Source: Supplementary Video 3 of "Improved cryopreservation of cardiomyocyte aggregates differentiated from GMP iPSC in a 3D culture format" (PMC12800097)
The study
The authors differentiate a human induced pluripotent stem cell line (R26, from cord blood CD34+ cells) into cardiomyocyte aggregates in shaken suspension culture, freeze them in different media with or without Y-27632 pre-treatment, and assess them before freezing and after thawing.

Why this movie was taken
It is part of the functional tests. By number it matches the supplement's Extended Data Video 3, a fresh, never-frozen aggregate at differentiation day 14, the age-matched control for thawed aggregates. This is not certain: the file list and the supplement's numbering do not fully agree, and a thawed aggregate is possible. Transmitted-light, greyscale, single panel, no fluorescent marker. In this assay aggregates lie in a salt buffer with electrodes dipped in it and are pulsed (stated as 10 mA) at 0.5 or 1 Hz; which frequency applies here is not stated. 181 frames, 672 by 512 pixels; frame interval and scale are not given, and no clock or scale bar is visible.

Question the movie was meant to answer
Does the aggregate move during electrical stimulation, and if so, where, how much and with what rhythm?

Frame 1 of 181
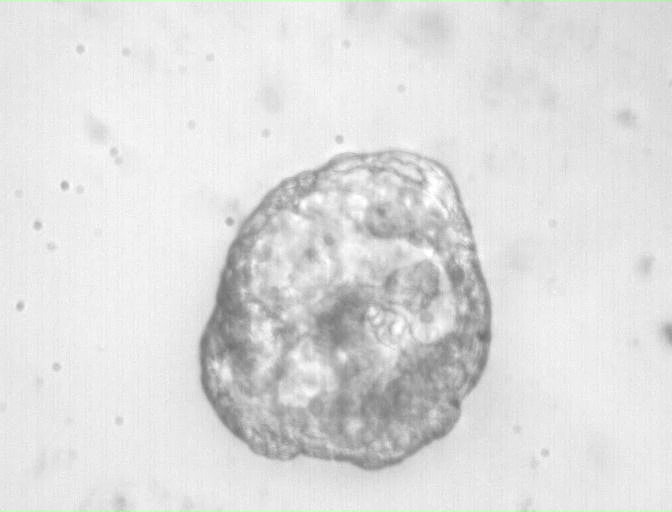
The system is a free-floating aggregate of human iPSC-derived cardiomyocytes, probably mixed with some non-muscle cells that transmitted light cannot tell apart. In cardiomyocytes generally, depolarisation opens sodium and L-type calcium channels, calcium entry triggers further release from the sarcoplasmic reticulum, and the sarcomeres shorten until calcium is pumped away. Gap junctions spread excitation, so coupled cells can pull together. Immature cardiomyocytes like these often also beat spontaneously. The experiment asks whether field pulses from the electrodes drive this chain from excitation to contraction: captured tissue should shorten once per pulse, while spontaneous beats need not keep that rhythm.

The aggregate is a cohesive body with a continuous, gently lobed surface and no obvious cells shedding from its edge, suggesting intact cell-cell adhesion. Its interior is uneven: dense, light-scattering tissue lies along the lower part and in a central patch, while clearer regions are probably thinner tissue or fluid-filled cavities. One such region, enclosed by a curved wall, holds a rounded cell mass beside a cluster of refractile vesicles or cells. If contractile muscle is unevenly distributed, movement may be too. A single frame cannot show whether the tissue is relaxed or contracted, and this architecture does not settle whether the aggregate is fresh or thawed.

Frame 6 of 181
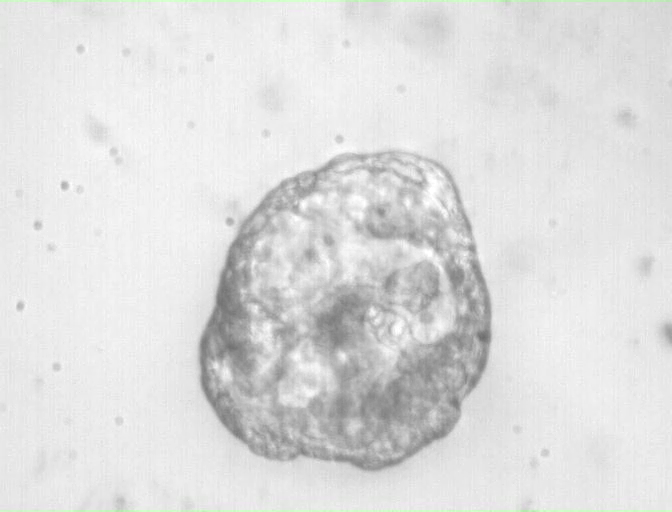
The aggregate shows no clear contraction in this interval. Its outer wall, the curved wall of the clear region, and the rounded cell mass and refractile cluster beside it keep essentially the same positions. The small differences in the interior's texture are too slight to count as a beat. The surrounding particles also stay put, so neither flow nor drift is obviously masking movement.

The muscle is probably in a quiet phase between beats, with cytosolic calcium low and the sarcomeres relaxed, although calcium and voltage are not measured here. It could instead be holding a steady contracted state, or a weak twitch could be too small to see. Because neither the pulse times nor the frame interval is known, six still frames do not show that stimulation failed. They do give a stable reference shape against which a later shortening, and its return, can be judged.

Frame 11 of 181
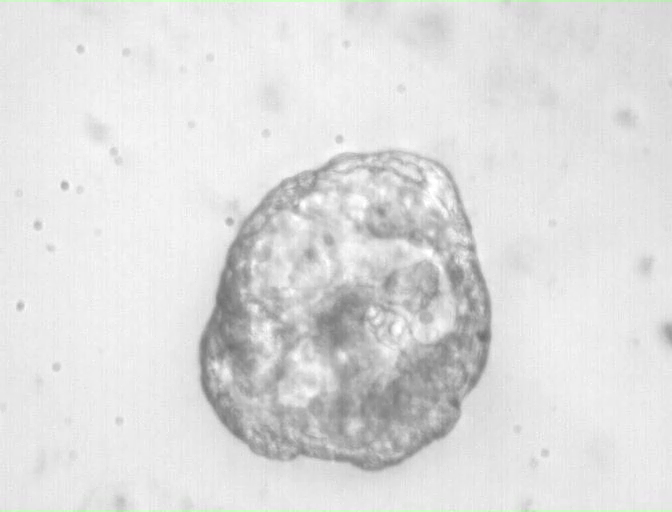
The aggregate remains mechanically quiet. Its outer wall, the dense patches and the contents of the clear region hold their positions throughout the interval, and no inward pull followed by a return can be followed through it. The slight changes in texture are no larger than the flicker between neighbouring frames, so they are not evidence of a local twitch.

The longer stillness extends the resting baseline and fits muscle waiting between beats, probably with its sarcomeres relaxed. A beat that was already relaxing at the start would be expected to show the walls slowly easing outward, and none do. A sustained contraction is not excluded, because it would look equally still. Whether a pulse fell within these frames is unknown, so the stillness cannot yet separate a pause between pulses from tissue that failed to respond.

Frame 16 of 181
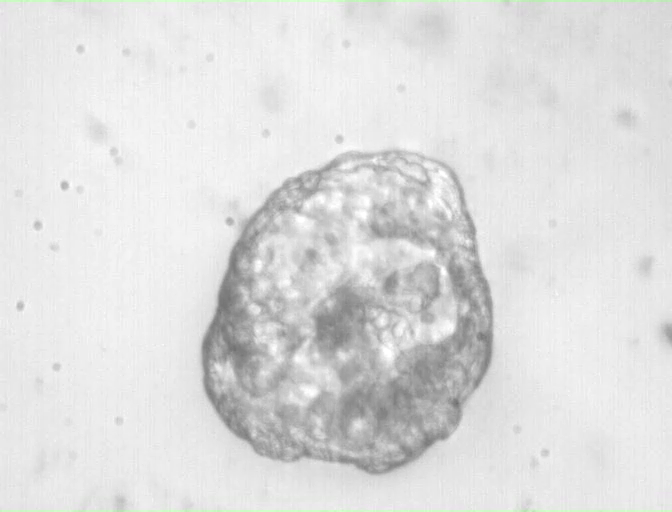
The aggregate has started what is probably its first visible beat, and the muscle is still shortening at frame 16. It is at rest through about frame 11, begins to deform at 12, reaches roughly half of its final internal shape change by 13–14 and about four-fifths by 16. Dense tissue shifts around the clear region, whose rounded lower wall becomes flatter and more angular as the cell mass and refractile cluster beside it are displaced. The pale patch toward the lower left also narrows. The outer wall has begun to follow, moving by about 1% of the aggregate's width without overall shrinkage, while the surrounding particles stay put, so this is not stage movement.

The abrupt onset fits coupled cardiomyocytes shortening together after depolarisation and calcium release, deforming softer or non-contracting regions. Some texture change may be tissue tilting through focus. The earlier stillness now looks more like rest than sustained contraction, although relaxation has yet to be seen. One beat cannot distinguish a captured pulse from spontaneous firing.

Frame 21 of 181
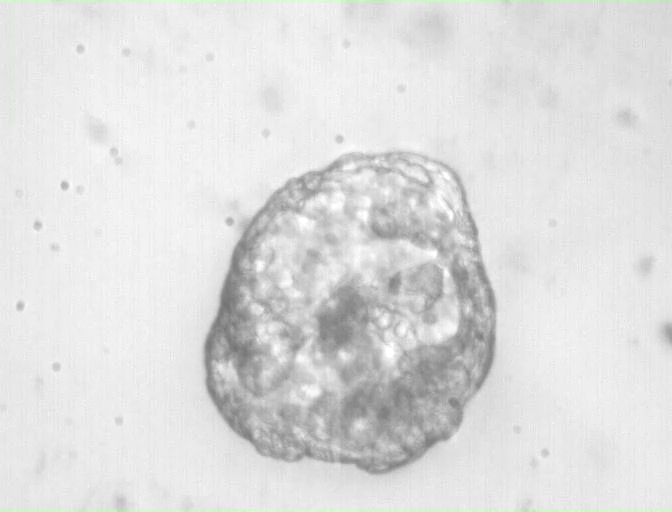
The cardiomyocytes finish building their contraction in this interval and only begin to relax at its end. Internal deformation goes on growing after frame 16, peaks near frame 19 and has fallen only slightly by 21. Shortening therefore lasts about seven frames, fastest in the first two or three and slowing toward the peak, as expected when calcium release is abrupt but cross-bridge force builds against the load of surrounding tissue. Calcium is not measured here.

The whole body meanwhile slides toward the flank that holds the clear region, by just under 2% of its width. Both flanks move the same way while the surrounding particles stay fixed, so it is being displaced or rocked rather than squeezed smaller. This shift starts later than the internal deformation and peaks about a frame after it, near frame 20, so off-centre muscle is probably pushing or tilting the freely lying aggregate. Much of the apparent movement of the cell mass toward the nearby outer wall belongs to this shift. A return to the resting shape would confirm a beat; pacing remains untested.

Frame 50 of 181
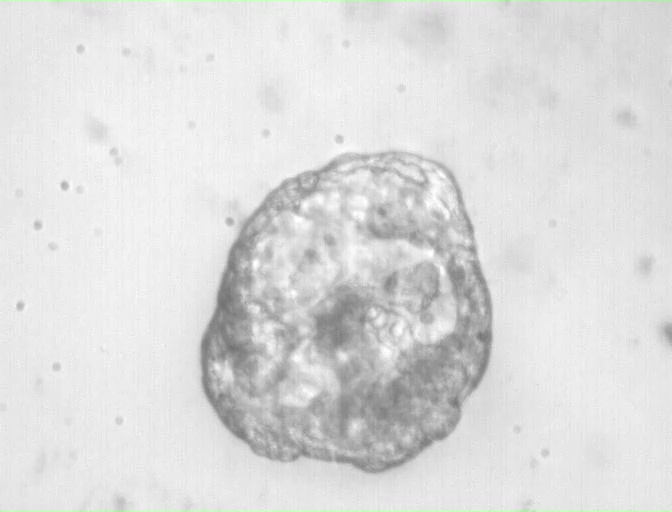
The aggregate has completed its first beat and gone through a second, so the cardiomyocytes are cycling between contraction and relaxation rather than holding a sustained contraction. By frame 28–30 the clear region has regained its rounded lower wall and the pale patch has largely reopened, though about a quarter of the first beat's internal deformation remains. The second beat starts at 31 with that residue still present, is near its peak at 36–38, is half released by 42 and almost fully released by 47–49. Frame 50 closely matches frame 30, perhaps with the first trace of another beat, so each shape change is largely reversible.

Half of each contraction develops within two or three frames of its start and the peak comes after about seven, whereas release takes about eleven, supporting fast activation and slower calcium removal. In these cells generally, SERCA takes calcium back into the sarcoplasmic reticulum [PMC3069979]. The same structures move each time, so excitation probably follows a similar route through coupled muscle. The outer body again mainly shifts sideways against fixed particles. The two onsets lie about 19 frames apart. One interval cannot establish regularity, and without pulse times it could reflect pacing or spontaneous firing.

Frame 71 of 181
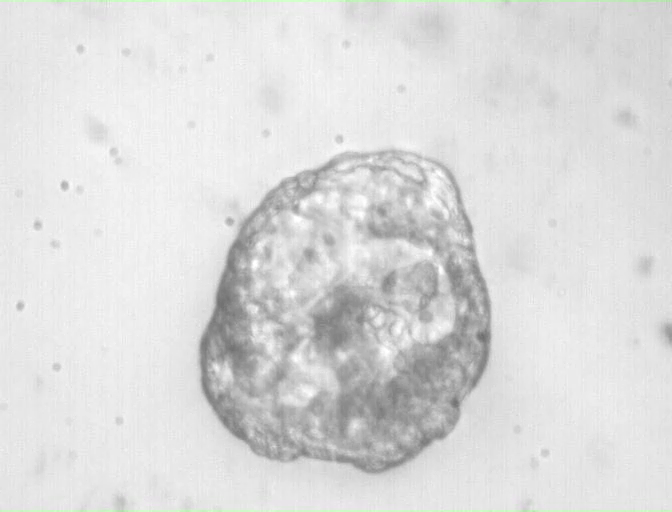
The cardiomyocytes go through a third beat, relax by about frame 67–69, and have already begun a fourth at frame 71. The third deformation starts at about frame 50: the lower wall of the clear region flattens, the pale patch narrows and the refractile cluster is displaced. It is near its maximum from 53 to 59. About two-thirds remains at 61, a fifth at 64 and almost none at 67, relative to the shape before and after the beat. The fourth contraction sets in at 70 and is nearly half developed at 71, so the muscle rests for only two or three frames between release and the next shortening.

Successive onsets are about 19, 19 and 20 frames apart, so the rhythm now looks regular. The same structures again move quickly and recover more slowly, with no visible fatigue or contracture, supporting repeated activation of the same coupled muscle. Regular beating suits one-to-one capture of pulses, but a stable spontaneous pacemaker within the aggregate could produce it too. The body slides sideways with the beat and then returns closer to its starting place than after the second beat.

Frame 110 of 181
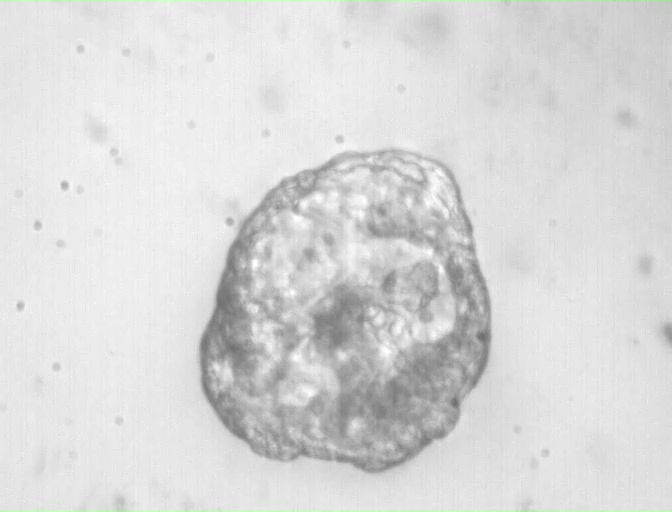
The cardiomyocytes complete a fourth and a fifth beat and start a sixth. The fourth, already under way at 71, is near its maximum from 74 to 79, half released by 83 and relaxed at 88–89. The fifth begins at about 90, is almost fully developed by 93, peaks near 96 and is released by 107–108. By 110 the sixth is about a third developed, so frame 110 resembles frame 71 because both catch the muscle early in a contraction. The pale patch narrows and the refractile cluster is displaced as before, with no shedding or loss of cohesion. The internal deformation is as large as in the second and third beats, so the same coupled muscle is probably activated each time.

The whole body still slides with each beat, by about 1% of its width, less than in the first beats. The shift peaks three or four frames after the internal deformation, as if the contracting tissue drags a passive body behind it. Onsets remain 19–20 frames apart. Such steadiness is expected of capture, but a stable spontaneous pacemaker remains possible. Twenty frames would be one pulse at 1 Hz only if filming ran at about 20 frames per second, or at 0.5 Hz if at 10; the rate is unknown.

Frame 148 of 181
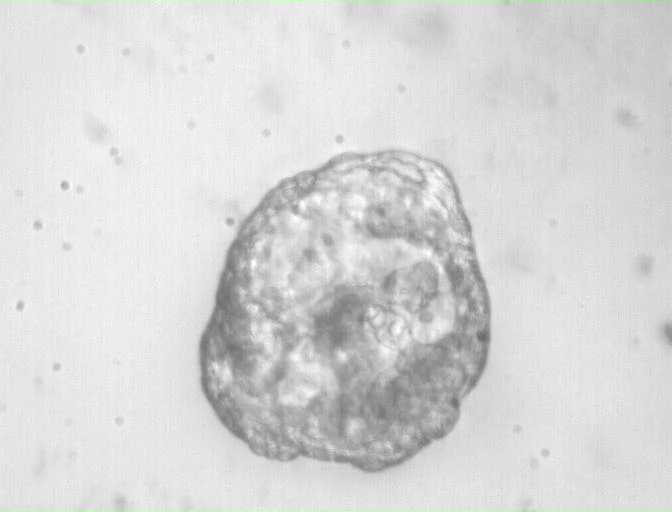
The cardiomyocytes keep up the same cycle through a sixth and a seventh beat and are back at rest at frame 148. The sixth contraction, starting at 109–110, is near its maximum from 113 to 118 and relaxed by 126–128. The seventh begins at about 128–129, is mostly developed by 131, peaks near 134–136, is more than half released by 141 and almost fully by 145. The pale patch narrows and reopens as before. The deformation has the same pattern and size as in the preceding beats, with no weakening or slowing of release, so calcium removal and the ATP supply for pumping and cross-bridge detachment probably still keep pace.

The shape between beats is not quite constant. It creeps a little further from the opening resting shape with each cycle, without the contraction itself becoming smaller. This could be slight residual tension or slow tilting of the body. The interval remains about 19–20 frames, with a beat-to-beat variation of less than one frame. This favours a regular trigger but cannot on its own distinguish pacing from a stable spontaneous rhythm.

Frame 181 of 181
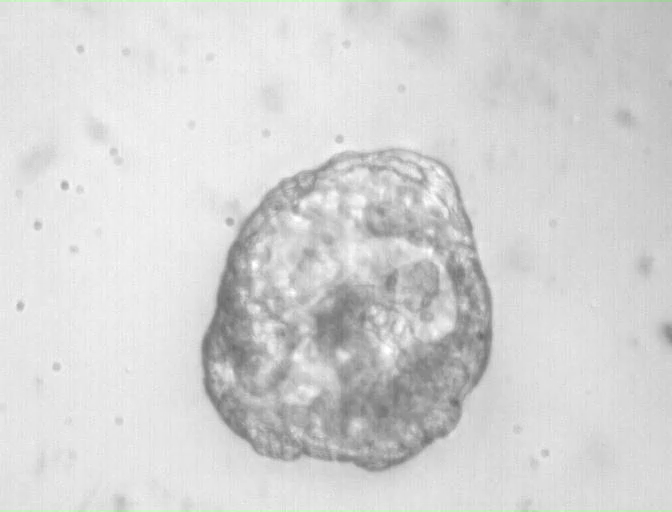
The cardiomyocytes complete an eighth beat and are well into releasing a ninth when the movie ends. The eighth starts at 148–149, peaks near 154–155, is more than half released by 161 and is at rest at 165–167. The ninth sets in at 168, is nearly half developed at 169 and almost complete at 171, and peaks near 174. Release is under way from about 176, and by 181 only about a third of the deformation remains. The body slides sideways late in each contraction, as before.

Nine visible onsets average 19.6 frames apart. The aggregate therefore moves strongly inside and by only 1–2% of its width as a whole, with a near-constant rhythm and no evident fatigue, so contraction and relaxation work in connected muscle. In the companion recording of what appears to be the same aggregate, beats come every 38 frames although each contraction takes about as long. The two rates match the assay's 1 and 0.5 Hz, so capture of the pulses is now much more likely than a spontaneous pacemaker, although no pulse is visible. The motion itself cannot tell a fresh aggregate from a well-recovered thawed one.

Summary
The aggregate is a coupled cardiomyocyte tissue around softer or fluid-filled regions. In cardiomyocytes generally, depolarisation and calcium release shorten sarcomeres, and slower calcium removal relaxes them; neither voltage nor calcium is measured here. The muscle rests through about frame 11, then contracts nine times, starting near frames 12, 31, 50, 70, 90, 109, 129, 148 and 168. Onsets average 19.6 frames apart and vary by less than one frame. Internal deformation reaches half its size within two or three frames of onset and peaks after six to eight; release takes about eleven. The last beat is about two-thirds released at frame 181.

The pattern of deformation is nearly identical in every beat, so the same coupled muscle is probably activated each time. Beats two to nine are somewhat smaller than the first but do not weaken progressively, and no contracture or shedding is evident.

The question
The aggregate clearly moves. Dense tissue repeatedly deforms the clear region, refractile cluster and pale patch, while the body slides toward the flank holding the clear region by just under 2% of its width in the early beats and about 1% later. The outline does not shrink. Displacement is not calibrated in micrometres.

The rhythm very probably follows the stimulation. In Supplementary Video 2, which appears to show the same aggregate, beats come every 38 frames, almost twice as far apart, although time to peak is the same. Playback speed therefore does not explain the difference. A second aggregate also shows about 37 and 19 frames in Videos 4 and 5. These rates match 0.5 and 1 Hz at 19–20 frames per second, which would make this the 1 Hz recording, with a peak about 0.35 s after onset. Pulses are not visible, so this remains an inference.

Fresh or thawed status is unresolved. Two aggregates, each apparently filmed at two rates, fit the supplement's paired thawed entries better than its single fresh one. Kinetics would not settle it: in another study, time to peak and relaxation time at 1 Hz were similar in fresh and cryopreserved cells [PMC7611364].

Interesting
The opening rest shows no earlier beat relaxing, and all four stimulation recordings begin with roughly 8–12 still frames. Pacing probably began together with filming, and the tissue may have little spontaneous activity: no extra beats are evident in the long pauses at the slower rate. Moderate confidence. Record pulse markers and an unstimulated minute first.

Recovery between beats is incomplete at this rate. After the first beat about a quarter of the deformation remains when the next begins; at the slower rate less than a tenth remains. The next contraction therefore probably arrives before relaxation ends, which may also explain why later beats are smaller than the first. Fairly high confidence for the rate dependence. In other human iPSC cardiomyocytes relaxation has fast and slow phases, which may reflect calcium pumping and exchange [PMC7511828]. Image calcium over a range of rates and slow SERCA pharmacologically.

A slower creep of the resting shape adds to this and appears at both rates, though less at the slower one. Residual tension, tilting or focus drift could cause it. Low confidence. Image in volume and test with a myosin inhibitor.

The body slides later than the interior deforms, peaking one frame later in the first beat and about three or four in most others. Off-centre muscle may push viscous, passive tissue or rock the freely lying body. High confidence in the delay, low in the mechanism. Use fast volumetric imaging, then stain for cardiac troponin T and non-muscle cells.

